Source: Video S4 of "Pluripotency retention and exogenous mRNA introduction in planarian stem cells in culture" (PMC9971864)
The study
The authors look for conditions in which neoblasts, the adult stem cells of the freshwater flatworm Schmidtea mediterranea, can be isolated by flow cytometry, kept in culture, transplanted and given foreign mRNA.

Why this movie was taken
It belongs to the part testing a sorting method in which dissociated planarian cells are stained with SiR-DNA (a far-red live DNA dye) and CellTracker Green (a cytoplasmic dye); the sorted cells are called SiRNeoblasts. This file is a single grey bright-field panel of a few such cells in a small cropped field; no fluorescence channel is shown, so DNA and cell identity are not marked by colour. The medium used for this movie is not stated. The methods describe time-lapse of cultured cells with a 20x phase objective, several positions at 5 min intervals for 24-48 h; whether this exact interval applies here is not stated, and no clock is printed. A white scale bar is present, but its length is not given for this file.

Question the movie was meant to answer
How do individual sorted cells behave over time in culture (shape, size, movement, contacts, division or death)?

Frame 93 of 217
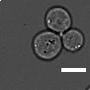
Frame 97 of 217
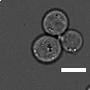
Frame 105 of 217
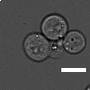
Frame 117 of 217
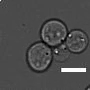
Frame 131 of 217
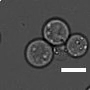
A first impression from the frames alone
Strongly unequal division that leaves a large daughter and a small, nearly transparent one. The frames show one round parent at 99. At 105 it is a large lobe plus a much narrower lobe with a thin, faint edge, and the difference is still there at 217. According to the notes, both lobes hold DNA in the companion recording. In other work neoblast divisions can have unequal fates, but the background does not predict so marked a size difference in isolated sorted cells. Inference: the spindle was off-centre, cortical tension was unequal, or the neighbours displaced the furrow. The low contrast suggests a thin cell, a lower refractive index or another depth, so the small size is only partly secure.

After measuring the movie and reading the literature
Unequal stem-cell division, already labelled by the authors
In this movie one sorted flatworm stem cell divides into a large daughter and a smaller, pale one, which the authors themselves titled an asymmetric division; the true volume of the pale cell cannot be measured without depth images.

What cannot be tested comes first: there is no z-stack and no membrane, viability or fate stain, so the pale daughter's volume, health and fate are unknown. The movie holds one division.

That division is unequal in appearance. The cell is round at frame 99, elongates at 101-102, furrows at 103 and is two cells by 104-105. The large daughter keeps essentially the parent's outline (12.4-13.4 px against 12.6-12.9). The small one could be fitted well in only two frames, at 8.3 and 8.7 px; a second fitting method failed even on the large control cell. Its edge has a third to a half of its sister's contrast but about four times that of blank background.

The companion recording of the same cells puts DNA in both daughters, so the pale object is not a bleb. The nuclei give a mixed answer. At 104-110 the small daughter's nuclear area is slightly larger than its sister's (ratio 1.25-1.35). From 131 to 217 it is about half (0.43-0.56, 5 of 5 frames), because the large nucleus expands and the small one does not. That fits less cytoplasm in the small cell, but also damage. DNA totals are not 1:1 and reverse between 102 and 104, while their sum hardly changes; the outline on that side weakens at the same time. A division axis tilting in depth is the simplest inference, and would explain much of the paleness.

Unequal daughters appear in 2 of 3 independent divisions (this one and mmc5) and not in mmc6. A pale daughter appears in 1 of 3, so paleness is not shown to go with small size. The authors chose and titled these movies, so they give no frequency.

The paper already reports the event. It titles this file an asymmetric cell division in bright field, and judges asymmetry partly by cell pair size. Figure 1F and 1G show wide and narrow lobes and large and small daughters; Figure 2 and Figures S1, S3 and S4 add no size data. Elsewhere about half of neoblast divisions are described as asymmetric by marker level.

The first reader's observation is therefore right, its caution about depth is justified, and its suggestion that the asymmetry was unexpected is answered by the paper. Spindle offset, cortical tension and neighbour contact remain untested. What is left as new is a rough measurement of one cell.

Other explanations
(a) Nearly equal volumes, the pale cell only at another depth or partly hidden: about 15%. For: DNA focus and contrast change together; nuclei not smaller at 104-110. Against: defocus should enlarge, not shrink, a nucleus; the sister's outline is as large as the parent's.
(b) Pale daughter damaged or dying, which may also coexist with real asymmetry: about 10%. For: pale from 104, granules hardly move, and its nucleus fails to expand. Against: compact DNA remains to 217 and fades in step with the others (small 11.4 to 7.9, large 18.2 to 11.0 thousand). No viability stain.
(c) Bleb or fragment: below 2%, DNA is inside.
Mechanism (spindle offset, cortical tension, neighbours): untested. Early lobes at 102-103 look broad and the notch is shallow, which weakly disfavours a strong spindle offset. In both unequal divisions the small lobe lay beside neighbours, in mmc6 the cell had none touching at division; n=3, not a test.

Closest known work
Nearest: PMC9971864 (opened), the source; same cell, same conclusion of asymmetric division. Left as new: only rough measurements from one cell (size ratio, late unequal nuclear area, low contrast).
PMC8533874 (opened, passages): about 50% of neoblast divisions during repopulation asymmetric by piwi-1 level; fate marker, not size.
PMC12286600 (opened, passages): 50% of divisions yielding a neoblast are symmetric renewal, by smedwi-1 level, in colonies; not size or live culture.
PMC7979843 (opened, passages): SirNeoblast sequencing; no division-size result in the passages read.
Not opened, abstracts only: PMC5905977 (C. elegans, smaller daughter fated to die); PMC8491657 (Drosophila neural stem cells, sibling nuclei of unequal size).

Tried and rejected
Circle fits of the small cell outside 106-108: captured by granules. Constrained grid search for its arc: failed on both the small cell and the large control, so it tests nothing. Volume conservation by spheres: sum about 1.3 parent volumes, unreliable. DNA ratio as ploidy: rejected, reverses from 1.3 to 0.6 within two frames. Multi-disc DNA fits: same late direction but erratic for the small nucleus (2.1 px at 190), replaced by watershed. My first-draft claim that the small nucleus was smaller throughout is withdrawn: it holds only from about 120-131 on. Saturation: 12-27 pixels near the division, daughters' peaks below it.

